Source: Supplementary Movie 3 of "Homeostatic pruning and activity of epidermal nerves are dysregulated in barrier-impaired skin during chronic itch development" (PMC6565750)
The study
The authors image sensory nerve fibres in the epidermis of living, anaesthetised mice, in normal skin and in mouse models of chronic itch with an impaired skin barrier, to examine how the nerves relate to the barrier as the epidermis turns over.

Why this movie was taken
It is part of the basic description of nerves in normal, untreated ear skin, in the stratum granulosum (the layer just under the cornified layer). Nav1.8-Cre drives tdTomato (red) in Nav1.8-lineage sensory neurons, which include virtually all nerves that enter the epidermis. Hoechst (blue), injected into the ear skin, marks keratinocyte nuclei; collagen second harmonic signal is collected in the same channel. Single panel, intravital multiphoton microscopy, shown as a 3D-rendered projection 46 µm deep. The printed clock (h:mm:ss) runs from 0:00:00 to 4:48:00 over 96 frames, so about 3 min per frame. Scale bar 10 µm.

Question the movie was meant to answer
Do sensory nerve endings in normal epidermis stay the same or change over several hours, and if they change, how?

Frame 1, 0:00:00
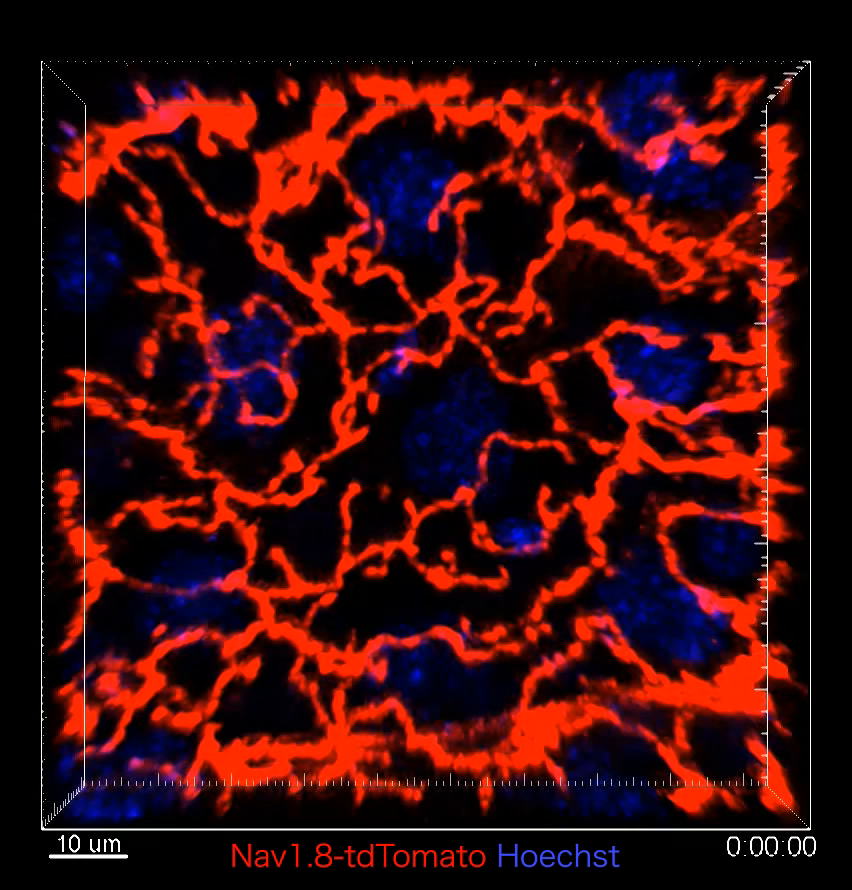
Sensory neurons send these Nav1.8-lineage axons from cell bodies in distant ganglia up through the dermis, and they end as free nerve endings among living keratinocytes, where they detect noxious and itch-provoking stimuli. Their surroundings keep moving: keratinocytes born in the basal layer rise, flatten in the granular layer, where tight junctions seal the barrier, and are then cornified and shed. An ending therefore has to hold its place while its neighbours pass by, probably by extending, retracting or losing its tip. The movie tests whether it does so within hours in healthy ear skin.

At the start, the skin is densely innervated. Thicker tdTomato-filled fibres or bundles give off thin, beaded branches, many of which curve around Hoechst-stained nuclei or dark spaces about one cell wide, as expected if axons run between keratinocytes. Several branches stop in blunt or hooked tips, apparent free endings where growth or retraction could show. The beads are typical of fine unmyelinated axons, so beading alone is not evidence of degeneration. Because the depth is projected, some apparent junctions may be fibres crossing at different levels, and the closed loops need not be true networks. One frame cannot show which tips are growing, retracting or stable.

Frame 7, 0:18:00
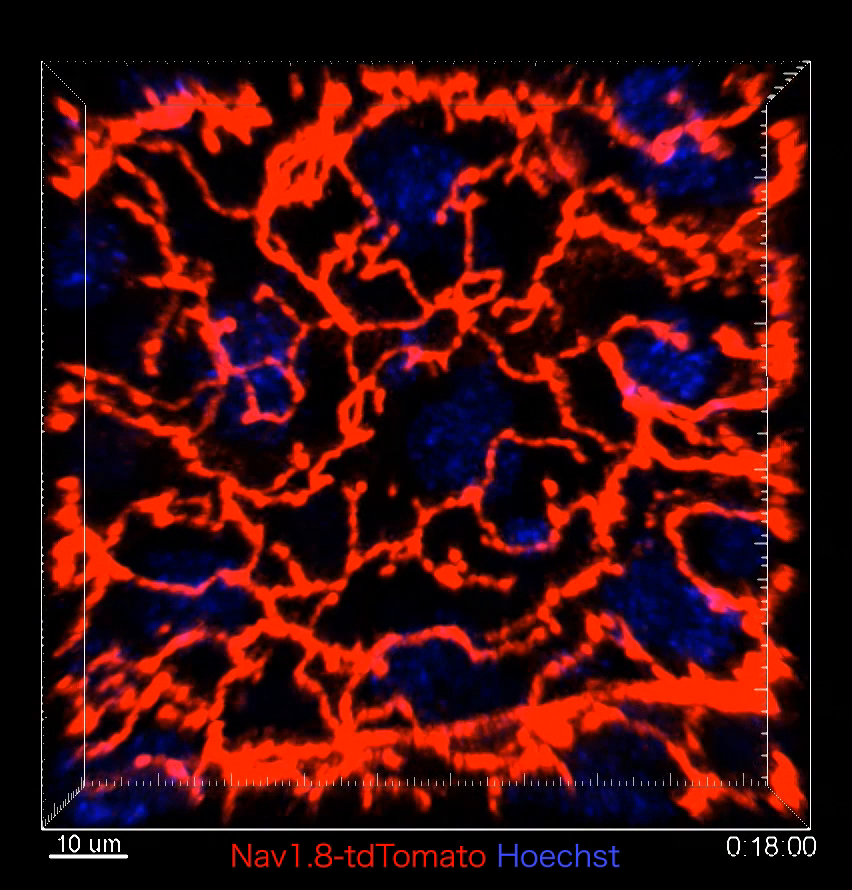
The sensory axons keep their main routes over these 18 minutes, while a few fine terminals change shape. Branch points and larger fibres stay in the same relation to the keratinocyte nuclei, allowing for a drift of the whole tissue by about 1 µm, so the arbor is not being carried apart by cell turnover on this timescale. The clearest candidate for growth is the hooked ending over the left-hand nucleus: its free tip turns back across a gap of roughly 4 µm that held only a faint trace at first, and by 0:15–0:18 a continuous strand reaches the parent branch, so the hook now looks like a closed ring. Local actin and microtubule assembly probably drives such extension, though neither is labelled here, and a faint strand rising into view could contribute.

Just above it, the down-turned tip of the neighbouring branch pulls back by about 2 µm and becomes blunt, so gain and loss occur over the same nucleus.

Beside the right-hand nucleus, one branch becomes blunter and thicker, and a nearby hairpin looks more broken into beads. Small changes in depth could produce both, so I would not call them retraction or degeneration. So far, remodelling looks confined to the endings.

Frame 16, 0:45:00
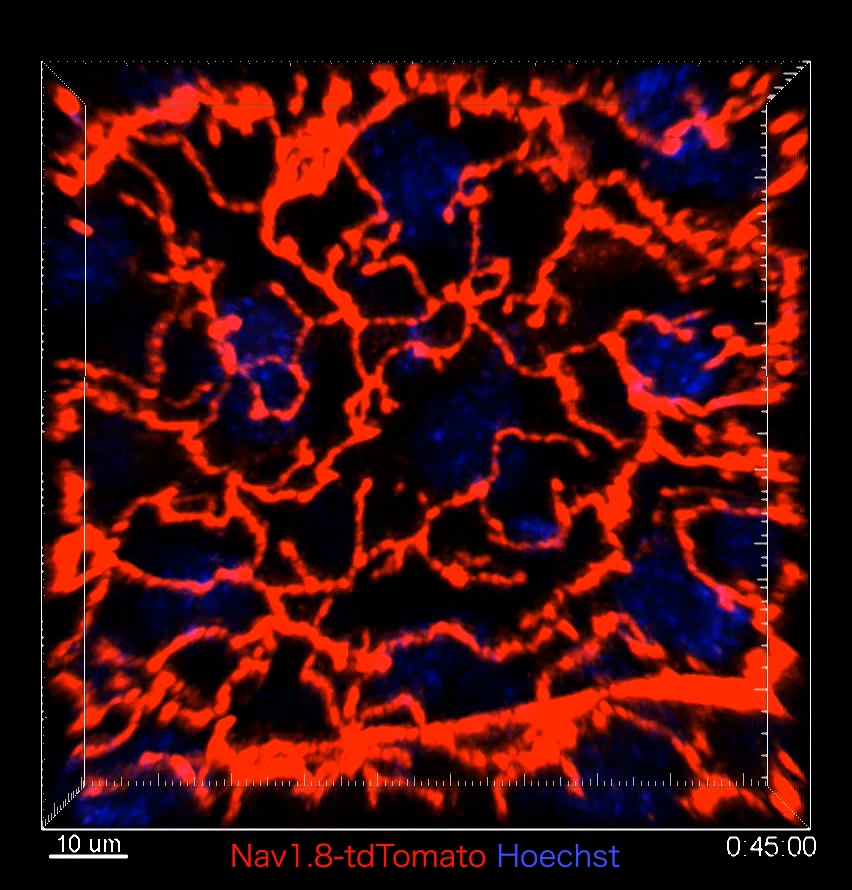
The sensory endings now both extend and withdraw, while the trunks and keratinocyte nuclei keep their arrangement. Beside the right-hand nucleus, the blunt ending stays put until about 0:39; then a thinner process leaves the shaft just beneath the blunt head and crosses the nucleus, advancing roughly 4 µm by 0:45. That is about 0.6 µm/min, plausible for cytoskeleton-driven tip growth and hard to explain by tissue drift, since the nucleus beside it barely moves. The blunt head shrinks to a rounded remnant as the process grows, so this ending replaces one tip with another. On the same nucleus, the opposing branch replaces its rounded end with slender forks, visible from about 0:24, perhaps exploratory sprouts.

Above and to the left of that nucleus, a branch junction sends up a spur 4–5 µm long by 0:39. It breaks into beads at 0:42 and only a faint stub is left at 0:45, so a sprout can appear and go within minutes; movement in depth could contribute. The forked twig above it keeps all three arms, whose ends swell into clubs. Gain and loss a few cells apart suggest that each ending is controlled locally rather than the arbor growing or shrinking as a whole.

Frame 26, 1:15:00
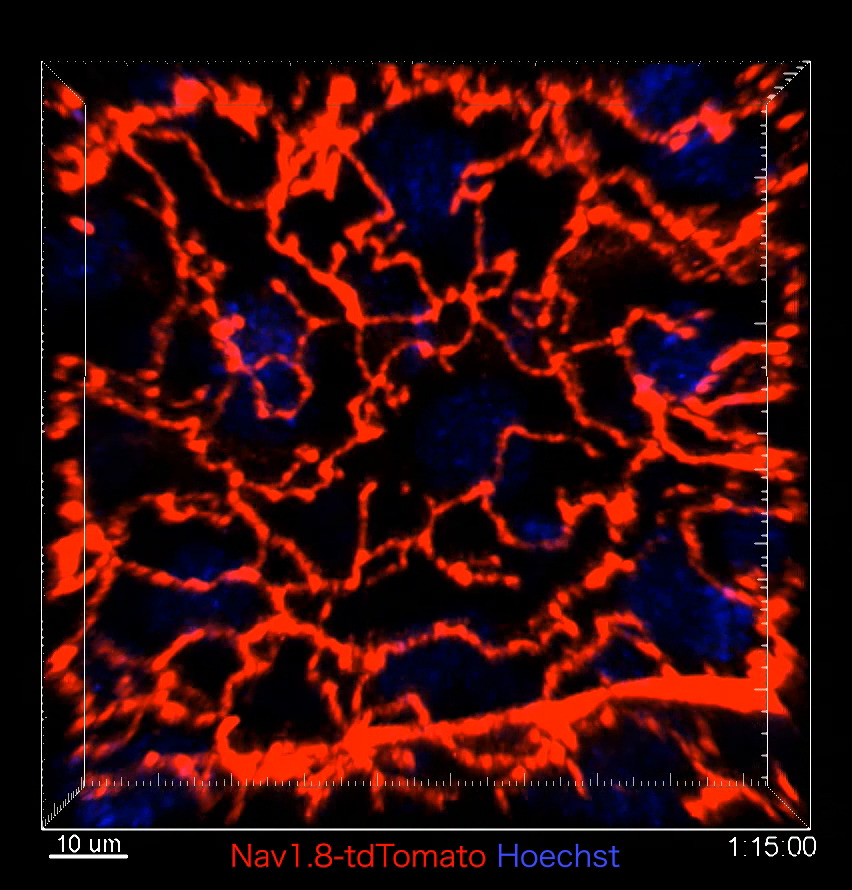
The sensory endings keep remodelling, with growth in bursts rather than at a steady pace. The process crossing the right-hand nucleus adds about 3 µm by 0:51, reaches the branch on the far side around 0:54, then largely holds its position and thickens. Contact with that neighbour, or a limit to the available intercellular space, may stop it; projected depth means that contact is unproven.

Along the same nucleus, the thick inner-flank stretch of the opposing branch is lost abruptly: it is continuous at 0:51, broken at 0:57 and only a faint beaded link afterwards, and from about 1:06 a gap also opens where a lower branch joined the trunk. Retraction or local pruning is plausible, but a dip in depth could thin these stretches too, so lasting loss needs later frames. The slender forks above persist, so they were not fleeting.

Beside the left-hand nucleus, the strand linking its arbor to the central trunk parts at the trunk by about 0:51. Its stump then shortens, leaving a gap of some 2 µm by 1:15, while the ring over that nucleus stays intact.

Between the central junction and the right-hand nucleus, a twig's side arm lengthens and curls into a small angular loop by 1:15, probably tracing a keratinocyte border. The trunks and nuclei hold their arrangement, so remodelling extends to linking branches as well as tips.

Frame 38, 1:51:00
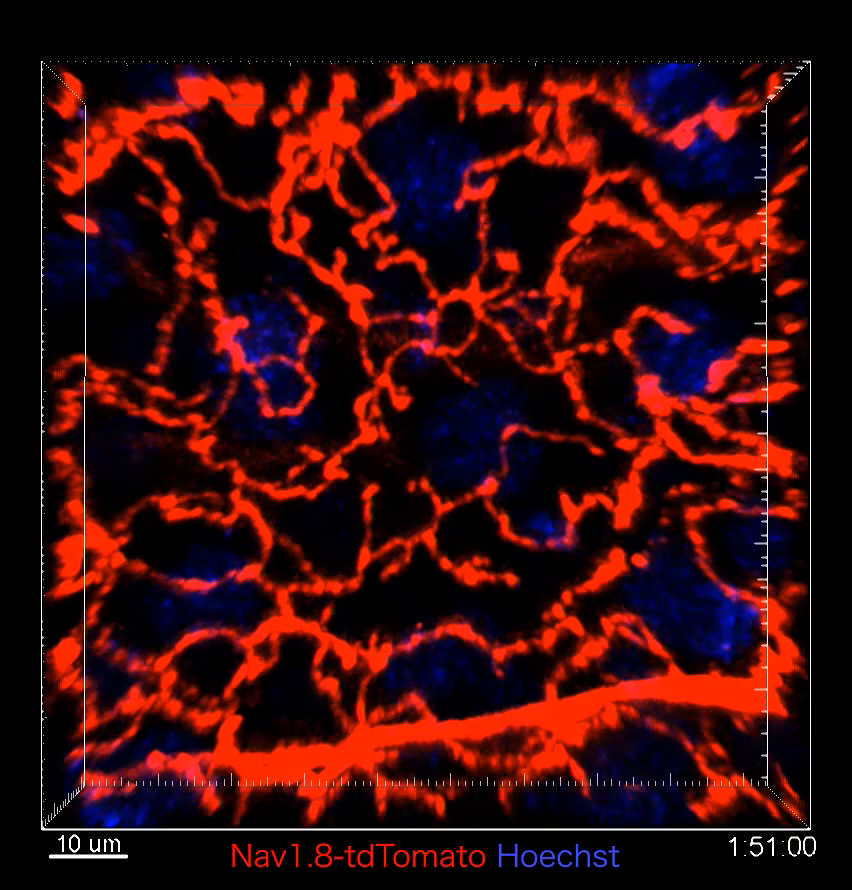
The sensory endings now give up several extensions while others keep growing, so their growth looks exploratory and reversible. The ring above the central junction, closed since the start, thins along its top and opens by about 1:39, leaving a stalk with a swollen tip. On the right-hand nucleus, the forks last until about 1:33 and then collapse into one blunt ending, so they survived for over an hour without becoming permanent. The process facing them thickens at its tip and draws back by perhaps 2 µm, which argues against lasting contact. Swollen tips fit cytoskeletal disassembly with cytoplasm pulled back into the stump, though neither is labelled. Beside the left-hand nucleus, the stump of the broken link shrinks to a knob, about 4 µm from the trunk it used to join, which makes lasting pruning likelier than a dip in depth.

Growth continues nearby. The twig's small angular loop persists, and its near corner extends about 3 µm toward the central junction, reaching it in projection by about 1:48. A hanging arm of the same twig extends about 4 µm down to a branch junction, mostly after 1:27. The link from this junction toward the nucleus becomes gapped, possibly early pruning or a dip in depth. Because the trunks and nuclei stay put, the endings appear to turn over faster than their keratinocyte neighbours rearrange.

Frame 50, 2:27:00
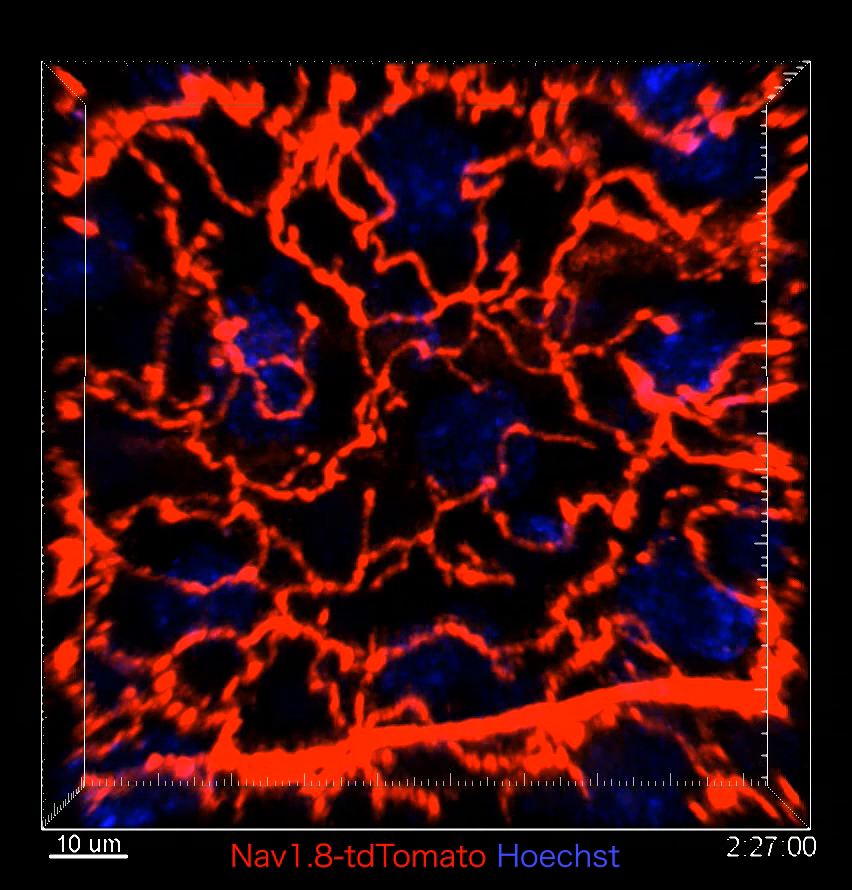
The sensory endings keep switching between loss and regrowth, and a link weakened earlier is briefly restored and then separated. On the inner flank of the right-hand nucleus, the lower branch advances about 3 µm up the border from about 2:06, so that by 2:09–2:15 it again meets, or nearly meets, the upper one as a thick strand. By 2:21 they are clearly apart: the lower one ends in a tapered tip and the upper one runs straighter to its blunt end. Straightening suggests the link had held it bent, so retraction or severing is plausible, though a dip in depth remains possible. The facing process loses its blunt end and by 2:27 lies as a thinner strand along the nucleus's lower border, apparently rejoining the lower branch, though depth overlap could mimic contact.

Nearer the centre, the swollen stump of the opened ring regrows into a slender hook from about 1:57, so swelling there did not mark permanent loss. The twig's small loop beside it has a faint lower side by 2:27, too recently to call pruning. Below the central junction, a thin process that has been creeping out over the central nucleus swells at its tip by about 2:09 and from about 2:18 turns a short side tip, which looks like steering at an advancing end. Trunks and most nuclei hold their places, so turnover still looks local.

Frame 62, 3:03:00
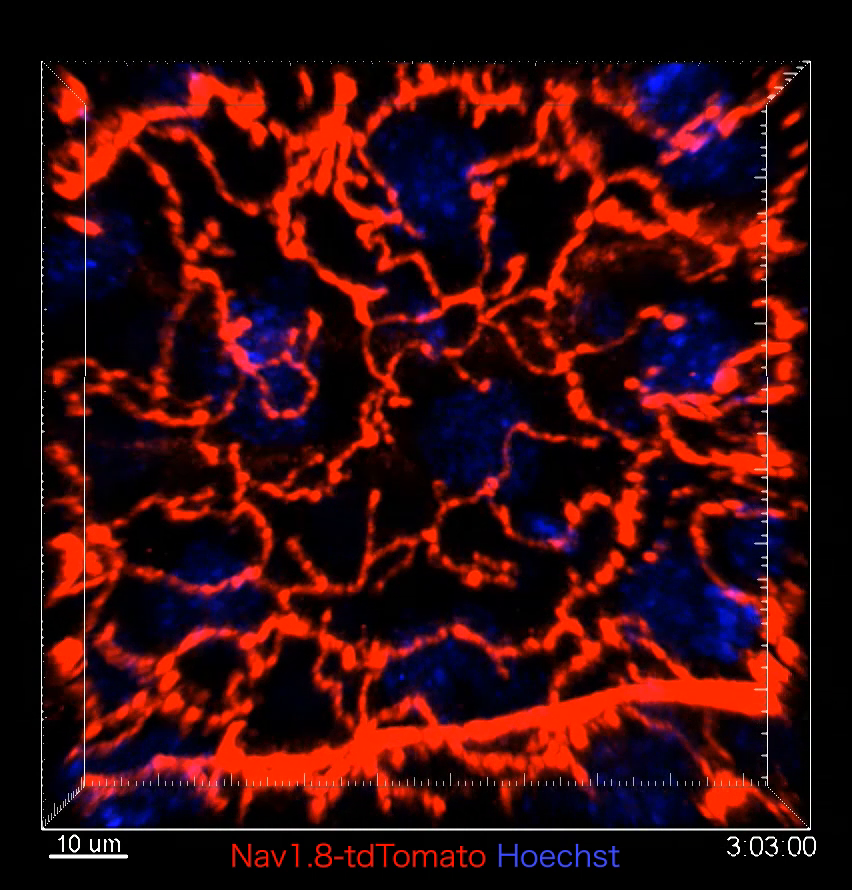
The sensory axons now lose part of a thicker branch point as well as fine tips. Below the right-hand nucleus, the lower branch's tapered tip goes within 6–12 minutes of 2:27. It shortens by roughly 5–6 µm, and small tdTomato-positive beads remain where it lay. Retraction with some local fragmentation would explain this, though beads could also belong to a thin or deeper stretch. The stout fork beneath it then narrows from about 2:39, its stem first, and by 3:03 its arms are joined only by thin, beaded links. The facing process leaves the nucleus's lower border from about 2:51 and gathers into a large rounded bulb, as a retracting ending would. Meanwhile the blunt ending above stays in place, so loss of its former partner did not trigger its own withdrawal.

At the upper centre, a hairpin opens and a beaded process extends over the adjacent nucleus, and by 3:03 a stub about 2 µm long buds from the trunk below it. At lower left, a linking branch acquires a gap, too recent to call pruning. The largest bundle and most nuclei keep their positions, arguing against wholesale degeneration or tissue movement.

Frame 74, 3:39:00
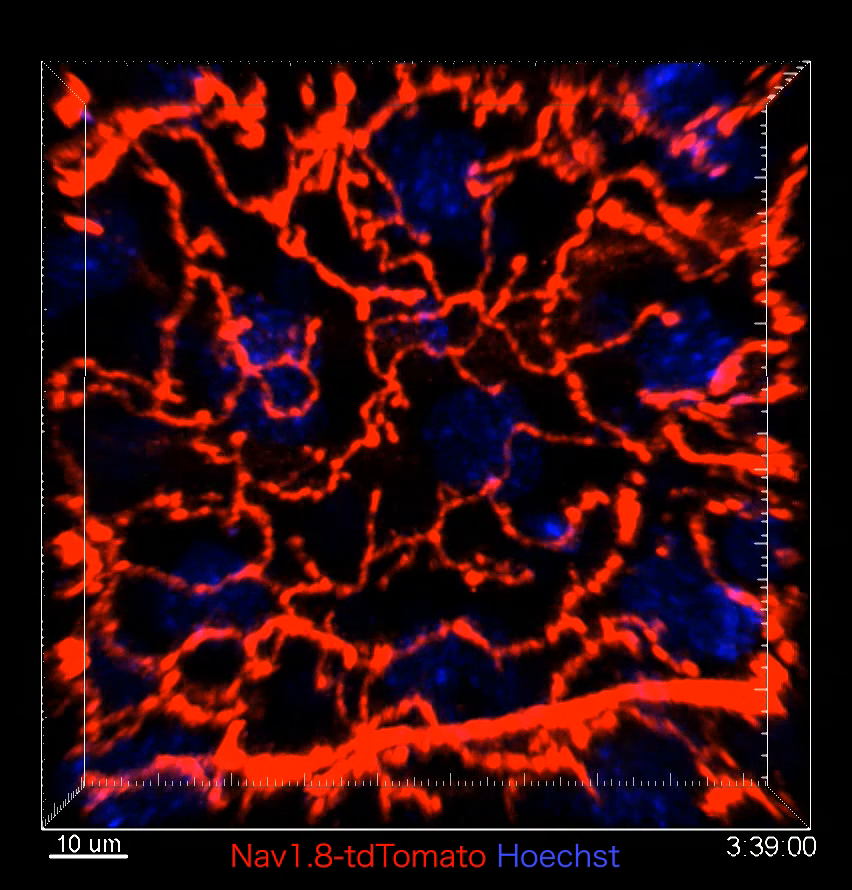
The sensory axons loosen further at the stout fork below the right-hand nucleus, while a new branch grows near the upper centre. The fork's arms were joined by thin links at 3:03; by 3:36–3:39 only dim, patchy signal spans the space between them. Withdrawal of the arms would explain this, but so would a link thinned or tilted in depth, so I would not call it severed. The beads left by the lost tip above have gone by about 3:15, some 40 minutes after it broke up. That supports true fragmentation there. In injured adult zebrafish epidermis, Langerhans cells rather than keratinocytes clear most axon debris (PMC10110399), but no such uptake is visible here. Just below and toward the centre, another thick beaded branch is now broken into short pieces.

At the upper centre, the short stub becomes a straight process extending about 5 µm toward the central junction by 3:39. Most of that comes before 3:15, at up to about 0.5 µm/min, after which it slows and thickens. At lower left, a linking strand becomes distinct between about 3:15 and 3:21, perhaps too abruptly for growth alone; a shift in depth could contribute. The main bundle and most nuclei hold their places, so loss and gain remain local.

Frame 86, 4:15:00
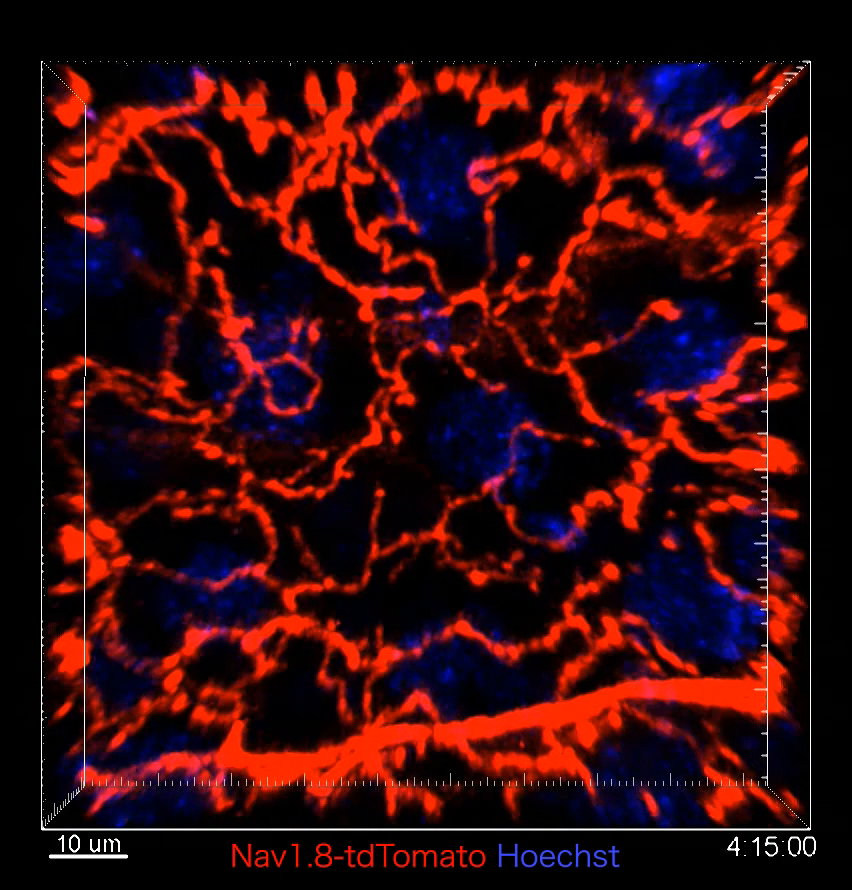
The sensory axons rebuild, at least in projection, a link that had faded. Below the right-hand nucleus, the arms of the stout fork are bridged again by distinct beads from about 3:54–3:57, and by 4:15 the bridge is a continuous strand. Regrowth along a thin remnant would explain this, as would a thin or deeper link coming back into view.

Just beneath, a small bead swells into a thick piece by about 3:51 and meets the fork, so it was probably not debris. The stout piece below it withdraws its lower end by 2–3 µm, while the branch stump facing it thins to a beaded tip, widening the gap from roughly 2–3 to 6 µm. Here retraction from both sides is likelier than a shift in depth.

At the upper centre, the lower end of the trunk that bears the new process pinches off as a rounded bead from about 3:51, so even a main route can lose continuity locally. The blunt ending on the right-hand nucleus's lower side tapers again along the border, another change of state. Links at the central junction thin only at the end, too recently to call loss. The main bundle and most nuclei stay put.

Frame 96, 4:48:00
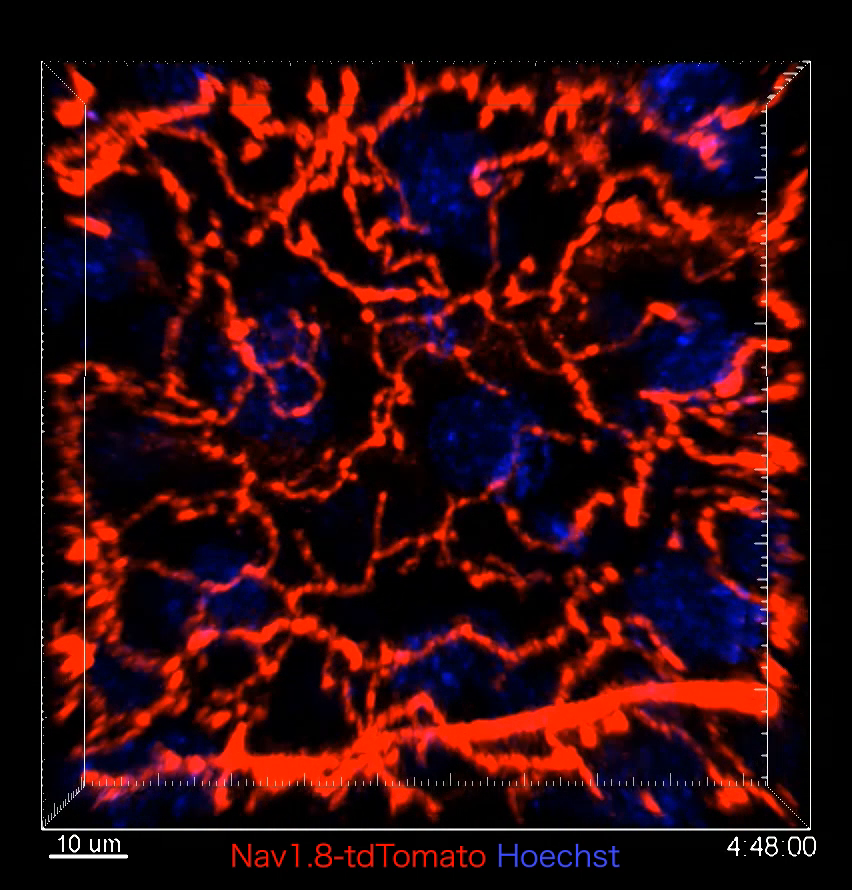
The sensory axons are still growing at the end of the recording. At lower left, a branch beneath a keratinocyte nucleus forms a short upward bud by about 4:30. By 4:48 this is a thin beaded process crossing about 5–6 µm of the nucleus to the strand above. The nucleus and both parent branches stay put, so local growth is likelier than tissue drift, though contact is unproven in projection.

Elsewhere links weaken. At the central junction, last interval's thinning has become a gap of about 3 µm on the right, which favours retraction or pruning. Below the right-hand nucleus, the reconnected fork's outer arm turns beaded and patchy, while the branch along that nucleus thickens. The hook over the central nucleus only dims, possibly a change in depth.

Over nearly five hours, endings in this healthy skin changed repeatedly by local gain and loss, while most main routes and most nuclei held. That could keep endings positioned as keratinocytes turn over, but tight junctions are unlabelled, so this movie cannot show whether the barrier guides the remodelling.

